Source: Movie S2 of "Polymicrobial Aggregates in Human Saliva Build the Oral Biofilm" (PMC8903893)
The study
The authors examine the natural structure and composition of the microbial community in human saliva, which includes single cells, microbial aggregates and bacteria attached to shed oral epithelial cells. They then film how these different units behave once on a surface.

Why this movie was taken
Most of the paper's imaging uses saliva cleared of human cells on hydroxyapatite disks. This movie instead uses whole saliva, with host cell-microbial aggregates, incubated in a 48-well BioFlux microfluidic plate to allow binding. It is a single greyscale view with no colour marker. The supplement describes this tracking as bright-field; the methods also mention fluorescence microscopy. 20x objective, one image every 10 min for 12 h; the printed clock runs from 0 to 720 min. No scale bar is visible in the frames supplied. Labels in the first frame mark an epithelial cell (white open arrowhead), bacteria attached to it (black arrowhead) and bacteria alone (thin arrow).

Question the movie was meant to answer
What happens over 12 h to bacteria attached to epithelial cells, and to bacteria alone, and how does coverage of the surface change?

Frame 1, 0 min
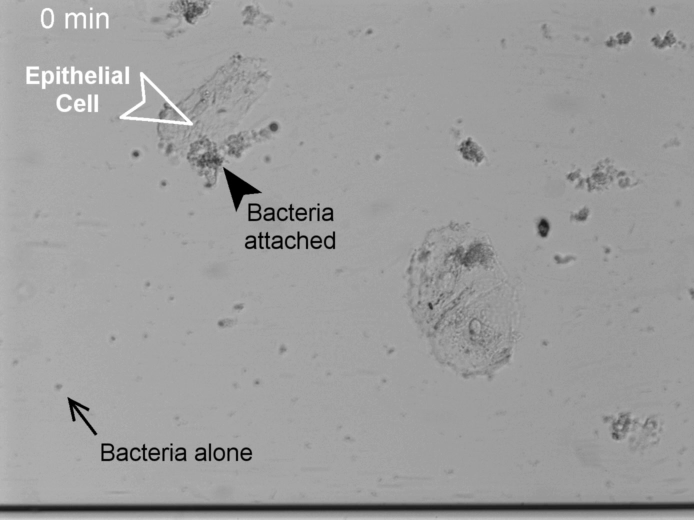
Saliva seeds oral surfaces with units of very different size, and here those units have just settled on the floor of a microfluidic channel whose wall runs along one edge. The largest are shed squamous epithelial cells, flat and wrinkled; the more central one still shows a small oval body that is probably its nucleus. The mucosa sheds such cells continually, and bacteria bind them through adhesins that recognise surface glycans and proteins, so each can carry a ready-made community. Both cells here bear dense granular patches: the labelled cluster at the edge of one, and a darker patch near one end of the other, which is probably bacterial too. Irregular aggregates without an obvious host cell lie between them, and tiny isolated specks, one labelled as bacteria alone, are scattered over mostly bare surface. Without a marker, contrast comes from thickness and refraction, so species, viability and some debris cannot be told apart.

The experiment asks which units become growth centres. Attached bacteria start with numbers, close partners for coadhesion and metabolic exchange, and possibly nutrients from the host cell; single cells must establish alone. At time zero, coverage reflects deposition rather than growth, and this single frame cannot show which units are firmly bound.

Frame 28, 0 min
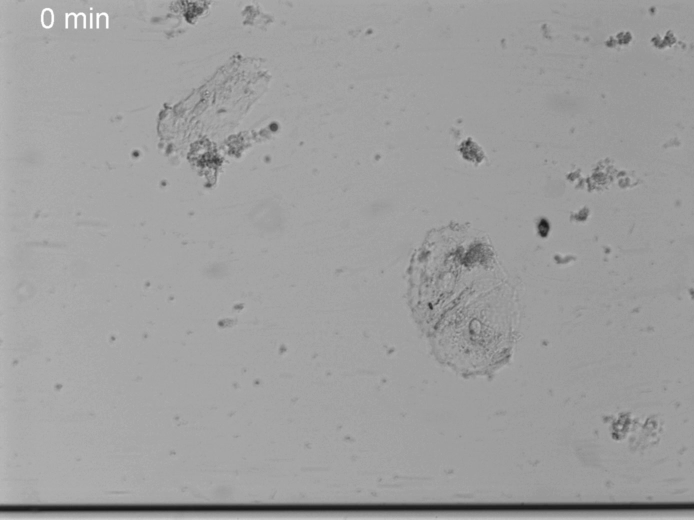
The community has not changed: the clock still reads 0 min, and the same epithelial cells, aggregates and isolated specks hold the same positions. Because no time has passed, their stillness says nothing yet about binding strength or growth.

With the labels gone, the upper epithelial cell shows how its bacterial load is arranged. The granular cluster crowds one end of the cell, and a lumpy arm runs from it past the cell margin to a dark round body, while most of the cell carries only sparse granules. The attached community is therefore concentrated rather than spread evenly, and part of it overhangs the host cell. That arm is probably held by bacteria sticking to one another or by salivary mucus, though it may include debris. If these bacteria grow, the overhang could give them an early route onto the bare channel floor.

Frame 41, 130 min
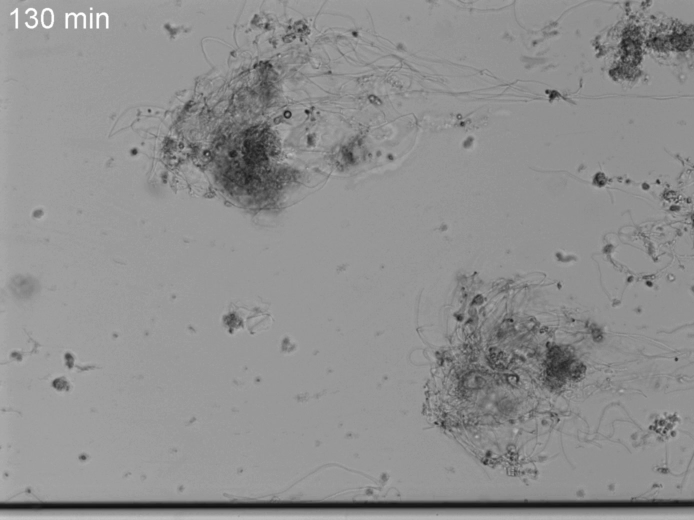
The bacteria carried on the epithelial cells have become the dominant growth centres. On the upper cell, the cluster thickens into a dense mass and the sparsely loaded remainder fills in. Fine filaments emerge by 40 min, then lengthen and multiply, trailing in one direction until some leave the field by 130 min. They are probably filamentous bacteria or chains growing along their whole length and aligned by flow, although trapping or stretching of strands could contribute. The lower cell also gains granules and a looping filament fringe.

Bacteria without a host cell are not all idle. Most specks stay tiny, but the one labelled as bacteria alone holds its place and covers about four times the area it had at 10 min, and another speck on the open floor triples. Both thicken gradually, which fits division better than one arriving clump.

Capture also adds biomass: thin translucent bodies, probably shed epithelial material, lodge beside the lower cell by 30 min and against the upper community from 80 min. Attachment is selective: a dark compact body near the lower cell is gone by 10 min and another is reduced to small specks, while a large aggregate seen at 40 min has left by 50 min. The lower cell itself shifts and turns with its bacterial patch by 30 min, so it was initially only loosely anchored.

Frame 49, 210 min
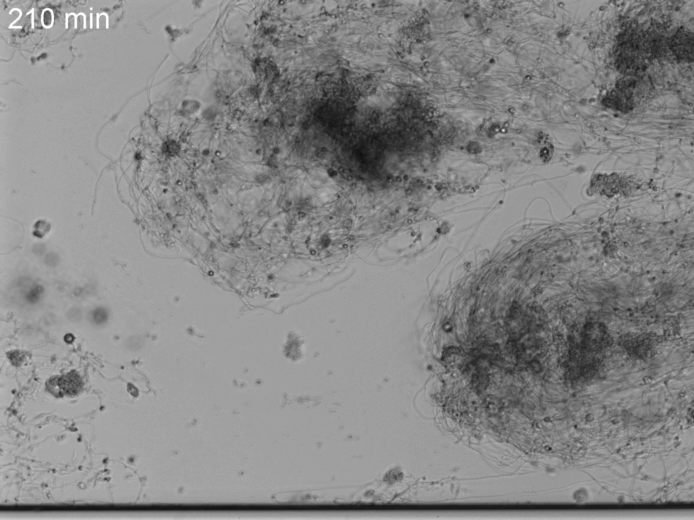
The two host-cell-associated communities are turning from patches into broad filament mats, and they now cover much of the downstream half of the field. Their upstream edges stay nearly fixed while the mats widen sideways and fill downstream, the lower one most quickly between 140 and 180 min. That pattern fits filaments elongating and dividing along their length, bending into arcs where the mat is anchored and aligning with the presumed flow. An open mesh could also trap passing cells, so growth and capture cannot be separated.

The upper dense core enlarges, becomes lobed and shifts downstream, so it is probably carried by a deforming filament network rather than fixed to the floor. The epithelial cells themselves are now mostly obscured.

The speck labelled as bacteria alone is now a compact colony covering roughly twenty times the area it had at 10 min, and the growing speck on the open floor about ten times, so bacteria without a host cell can establish on the floor. They are the exception: about half of the specks followed between the mats barely change by 160 min, and some similar in size to the growers stay inert, so viability or species probably matters as well as starting number. Fine chains also spread around the upstream colonies after 160 min and may add captured cells. One aggregate disappears by 170 min, having shifted at 160 min, showing that attachment remains reversible.

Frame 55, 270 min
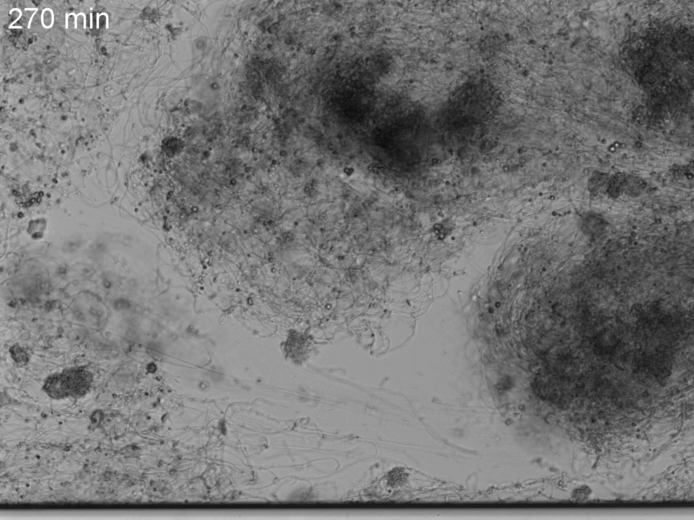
The mats are now thickening as well as spreading, and the lower one outgrows its anchorage. Its filament web darkens and its bacterial patches enlarge and crowd together. The upstream edge holds until about 240 min, then the whole front slides downstream through 270 min, leaving nearly bare floor behind. The mat therefore seems held by few attachment points, probably because a thicker, cohesive mass catches more drag; its blurred edge suggests partial lifting. Growth no longer maps simply onto surface coverage.

The upper mat keeps its upstream margin roughly in place while its core lobes spread apart downstream. Its side margin advances to meet the compact colony that grew in place from a speck on the open floor, so spreading communities may absorb smaller neighbours.

Upstream, filament webs quickly fill in around the colony that began as the labelled bacteria alone, and from about 230 min long strands stream across the open floor. The webs may include growth entering from outside the field. A further speck beside the channel wall has become a compact colony, while most specks on the remaining open floor still do not grow.

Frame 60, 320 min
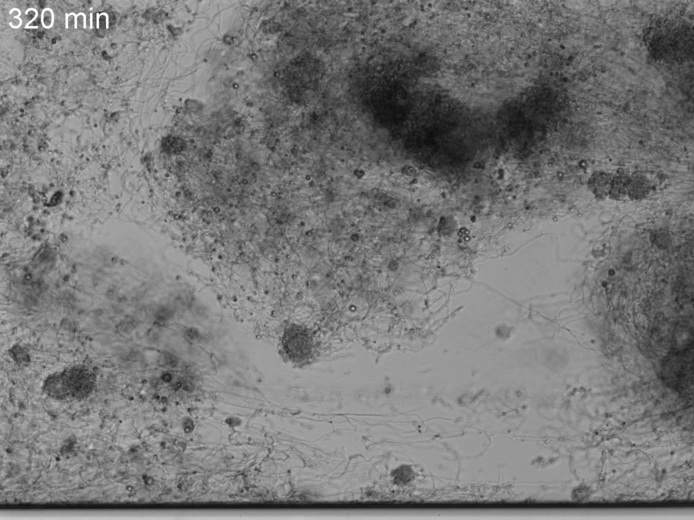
The lower filament mat loses its grip in a sudden step. Its upstream edge creeps downstream only slightly through 310 min, then by 320 min has jumped well back, carrying most of its dense patches toward or out of the field. Thin strands now span the gap from the upper mat, and sparse filaments remain on the exposed floor. This looks like tethers stretching or failing under drag while the mat stays cohesive, rather than cells dying or dispersing singly.

The upper mat holds its upstream margin, but its core lobes drift downstream and merge into a thick arc, so its interior still deforms around firmer attachments.

The compact colonies that arose from specks behave differently: the one at the upper mat's tip and the one near the channel wall stay put while becoming larger and denser. They are probably tightly packed, well-anchored microcolonies, so starting small on the floor did not mean weak attachment. Upstream, the webs thicken, and a blurred, probably raised mass extends downstream. Coverage therefore falls locally while biomass builds elsewhere.

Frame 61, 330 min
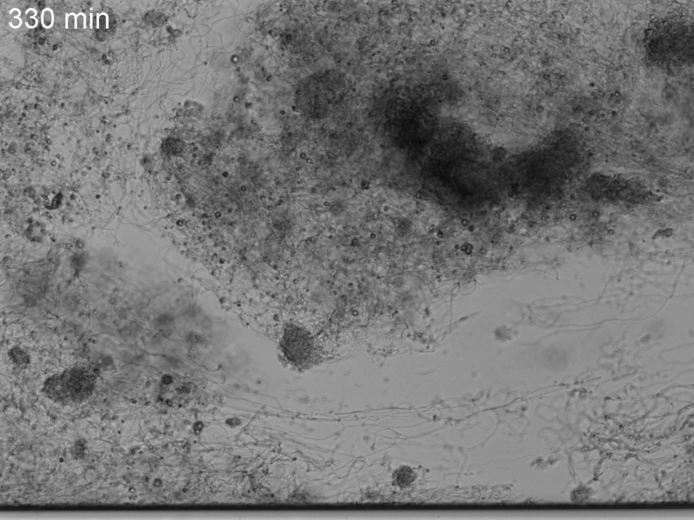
The lower mat finishes its failure: the whole dense body still at the downstream edge at 320 min has left the field by 330 min, within one imaging interval. It could have detached completely or lodged just downstream. Its exit as a mass suggests that its internal cohesion exceeded its hold on the floor. The separation is not clean, because looped filaments remain where it lay, some trailing downstream. The straight strand that had bridged to the upper mat is gone, so that tether probably broke or pulled free. These remnants could seed regrowth, though none is visible yet.

The upper mat shifts into the space. Its core arc moves downstream and sideways until it almost meets a compact aggregate that barely moves, and its downstream side margin extends over vacated floor. Ten minutes is too short for growth alone, so this is probably mostly deformation. Its upstream margin and the compact microcolony at its tip still hold, confirming that anchorage differs sharply between neighbouring communities.

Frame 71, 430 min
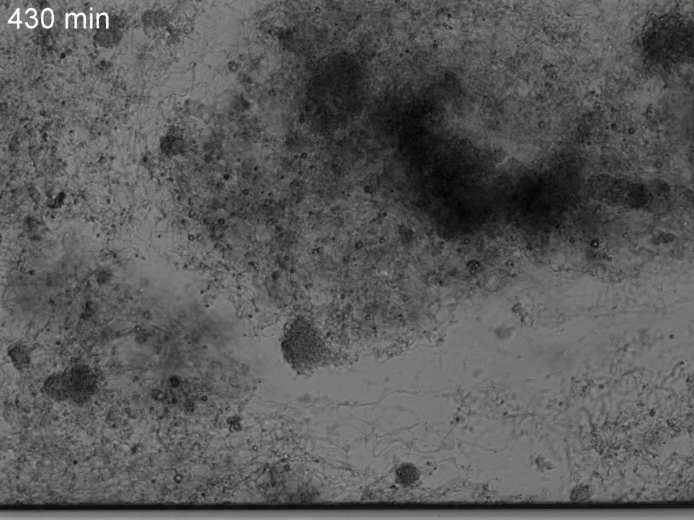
The surviving upper mat settles into a new balance and then mainly consolidates, having lost its neighbour. Its core arc sags toward the vacated floor and its side margin advances until about 360 min; afterwards both nearly hold. Quick movement followed by arrest suggests mechanical relaxation until remaining attachments, or the network itself, bear the load.

Growth continues more slowly within anchored structures: a dense lobe upstream of the core enlarges and compacts, and the microcolony at the mat's tip broadens without moving. Darkening at 430 min affects bare floor too, so it cannot be counted as biomass.

The compact aggregate beside the core lengthens downstream and separates into lobes by 380 min, so it was less rigidly held than I suggested earlier.

On the detached mat's footprint, remnant loops persist and become denser and more granular, probably through regrowth, perhaps with trapped cells. Yet long strands crossing the gap thin out, and much floor stays open, so recolonization is patchy.

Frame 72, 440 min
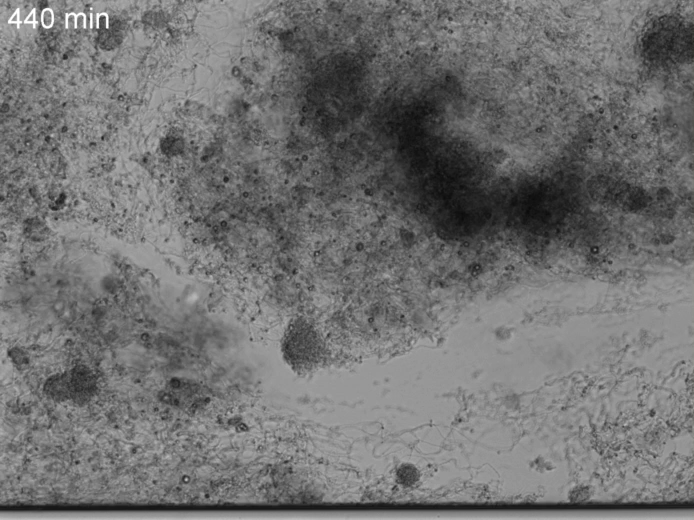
The upper mat holds its balance: its core arc, upstream margin and tip microcolony keep almost the same positions, so the remaining attachments still carry the load. Bare floor and mat brighten together, which supports reading the darkening at 430 min as an imaging change rather than growth.

The loosely held material is what moves. A small clump on the floor vacated by the lower mat is gone, leaving only faint strand material, while a compact body beside it stays. The long strand that crossed the gap downstream of the tip microcolony is no longer visible there, and other looping filaments in the gap are rearranged. These strands were probably pulled free or swept aside, since regrowth would not remove them.

Upstream, the blurred, probably raised mass shifts slightly downstream along the open lane beside the upper mat, and its tip reaches further. Compact aggregates beside it barely move, so it probably bends or slides around firmer anchors.

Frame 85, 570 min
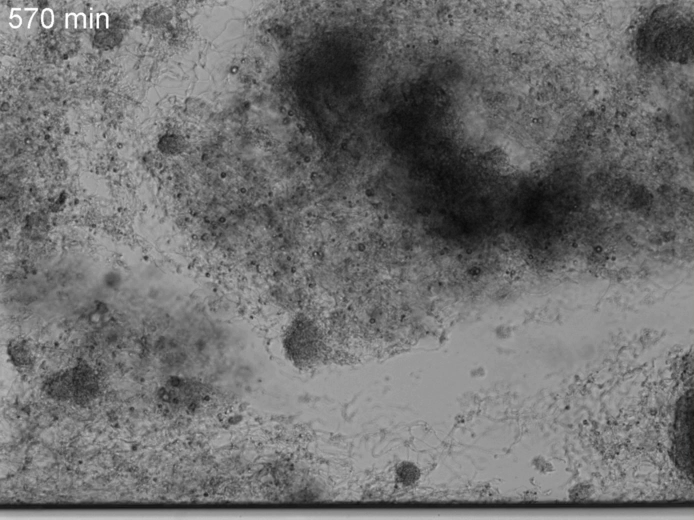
The established mat is now thickening in place rather than taking new ground. Its upstream margin and the side facing the open lane barely move. The dense lobe upstream of the core darkens and enlarges most clearly up to about 490 min, while the core arc broadens slightly; local growth probably contributes, though folding or compaction could look the same. The tip microcolony and the one near the channel wall hardly change in size, so not every anchored colony keeps expanding.

On the detached mat's footprint, remnant filaments gradually become a more granular mesh without covering more of the floor, which fits regrowth in place, perhaps with captured cells. By about 510 min, a compact, sharply bounded mass is pushing into view from downstream, and it advances steadily through 570 min. Moving against the presumed flow, it is probably expanding or being displaced by growth beyond the field. It could be part of the detached mat lodged there, but its origin is unseen. The lane between the communities stays mostly bare and thin strands near the mat fade. No new colonies arise there, so the few specks that grew did so early, while the rest remain inert.

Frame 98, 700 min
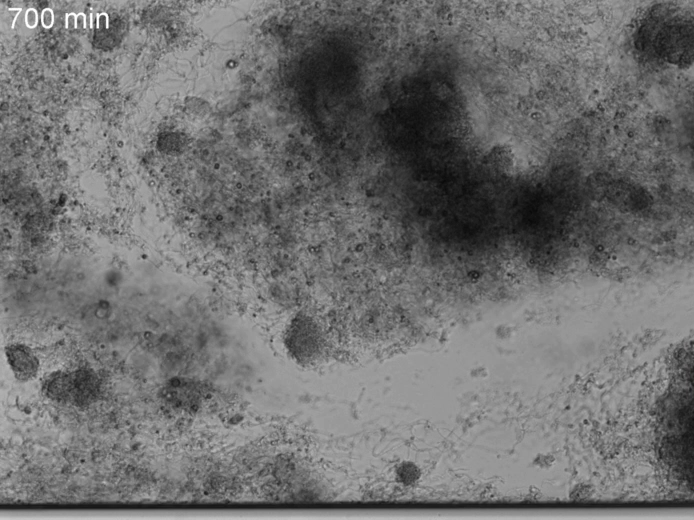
The biofilm is now close to a plateau in coverage, with change concentrated in its densest communities. The main mat's outer margins, tip microcolony and the microcolony near the channel wall barely move. Its core arc darkens and broadens a little, and a rounded lobe becomes more distinct on the arc's inner side, probably through local growth or slow folding.

The compact mass at the downstream edge keeps advancing upstream and widening, roughly doubling its visible area since 570 min. Its gradual progress contrasts with the abrupt slip of the lower mat, so expansion by growth is now more plausible than a passing fragment, though a push from outside the field remains possible.

Upstream, a small aggregate that began as a tiny speck enlarges and gains a sharp outline by about 630 min. Its larger neighbour, the colony grown from the labelled bacteria alone, keeps nearly the same size. The filament mesh between them and the wall turns paler and less crisp, so loose filaments may be lost or rearranged while tight clusters persist; slight defocus could contribute. The open lane gains no new colonies.

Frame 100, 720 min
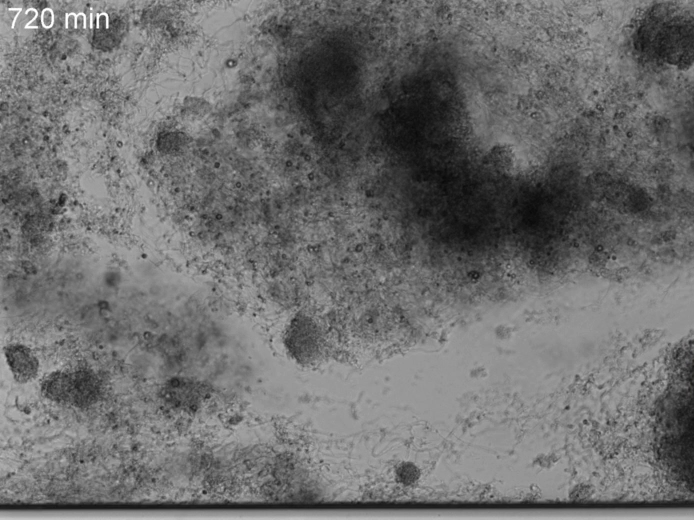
The biofilm ends the 12 h near a steady state in most of the field. Over these last 20 min the main mat's margins, core arc and tip microcolony hold position. The exception is the compact mass at the downstream edge, which keeps spreading at about its earlier pace, its visible area rising by roughly a tenth. Loose material also changes: a short strand beside the wall-side microcolony is gone by 710 min, probably pulled free or swept aside, while the larger loops persist, and the mesh along the wall upstream becomes slightly less distinct.

The movie shows that epithelial-cell-borne communities became the largest growth centres, but bacteria alone were not all without issue. At least four specks, including the labelled one, grew in place into compact, firmly held microcolonies, while most others stayed inert. Probably, ready-made numbers, adhesion and metabolic partnerships gave the larger units their head start. Coverage rose through growth, spreading and probably capture, but fell where the lower mat detached. Specks that were overgrown cannot be followed, each may have held more than one cell, and this is one field, so the single cells' share of the final mats remains unknown.

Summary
Saliva seeds a surface with bacteria in units of unequal size, and here the host-borne units drove most of the colonization. At 0 min, shed epithelial cells carried dense bacterial patches, while small aggregates and isolated specks dotted mostly bare floor. By 130 min the host-borne communities had sent out long filaments, probably filamentous bacteria or chains aligned by flow, and by 210 min these formed broad mats that obscured the epithelial cells. Meanwhile a few specks, including the one labelled as bacteria alone, grew in place into compact microcolonies. Growth, and probably capture of passing material, thickened both mats. The lower mat began sliding after 240 min and left the field as a cohesive mass between 320 and 330 min, leaving looped remnants. The upper mat shifted into the space, held from about 360 min and then mainly thickened. The compact microcolonies stayed anchored. From about 510 min a dense mass of unseen origin entered from downstream and was still spreading at 720 min. Coverage was otherwise nearly steady, with an open lane remaining between communities.

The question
The movie answers partly. Bacteria on both epithelial cells became the main early growth centres (0 to 210 min). Bacteria alone had mixed fates: at least four specks became microcolonies, the labelled one growing roughly twentyfold in area between 10 and 210 min, whereas about half of some fifty specks followed barely changed by 160 min. A host cell is therefore an advantage but not a requirement. In the companion movie of saliva fluid, clusters grew while the tracked single specks stayed static for 6 h, so growth of bacteria alone may be uncommon. Textured coverage, sparse filaments included, rose from about 14% at 0 min to 68% at 210 min and 92% near 300 min, fell to 88% when the lower mat left (330 min), recovered to about 93% by 390 to 430 min and then stayed near 91 to 92%. One field with two host cells, no viability or species marker, material entering from outside, and specks lost beneath the mats prevent separating growth from capture or measuring the single cells' full contribution.

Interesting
1. The lower mat left nearly whole while compact microcolonies nearby stayed. Cohesion may outgrow anchorage in filament mats, so that they spread as large fragments. The detachment is certain; the mechanism is moderately likely. Test: ramp shear while tracking mats, with matrix-degrading enzymes and stains for DNA and polysaccharide.

2. Filaments built the mats' early framework, and granular material later filled them. Filamentous bacteria may act as a scaffold that other species colonize or become trapped in. Confidence is moderate, since neither identity nor the source of the granules is known. Test: species-specific FISH over time, plus switching to cell-free medium after binding to separate growth from capture.

3. Similar specks had opposite fates: a few became firmly held microcolonies while many stayed unchanged, leaving a mostly bare lane. Viability, species, lag or more than one cell at the start could explain it; competition is another candidate, since in Pseudomonas aeruginosa aggregates outgrow single cells only when surrounding cells are dense [PMC4807362]. Confidence is high for the pattern in this field and low for any cause. Test: viability staining and species-specific FISH of tracked specks, and seeding single cells alone or beside established mats.

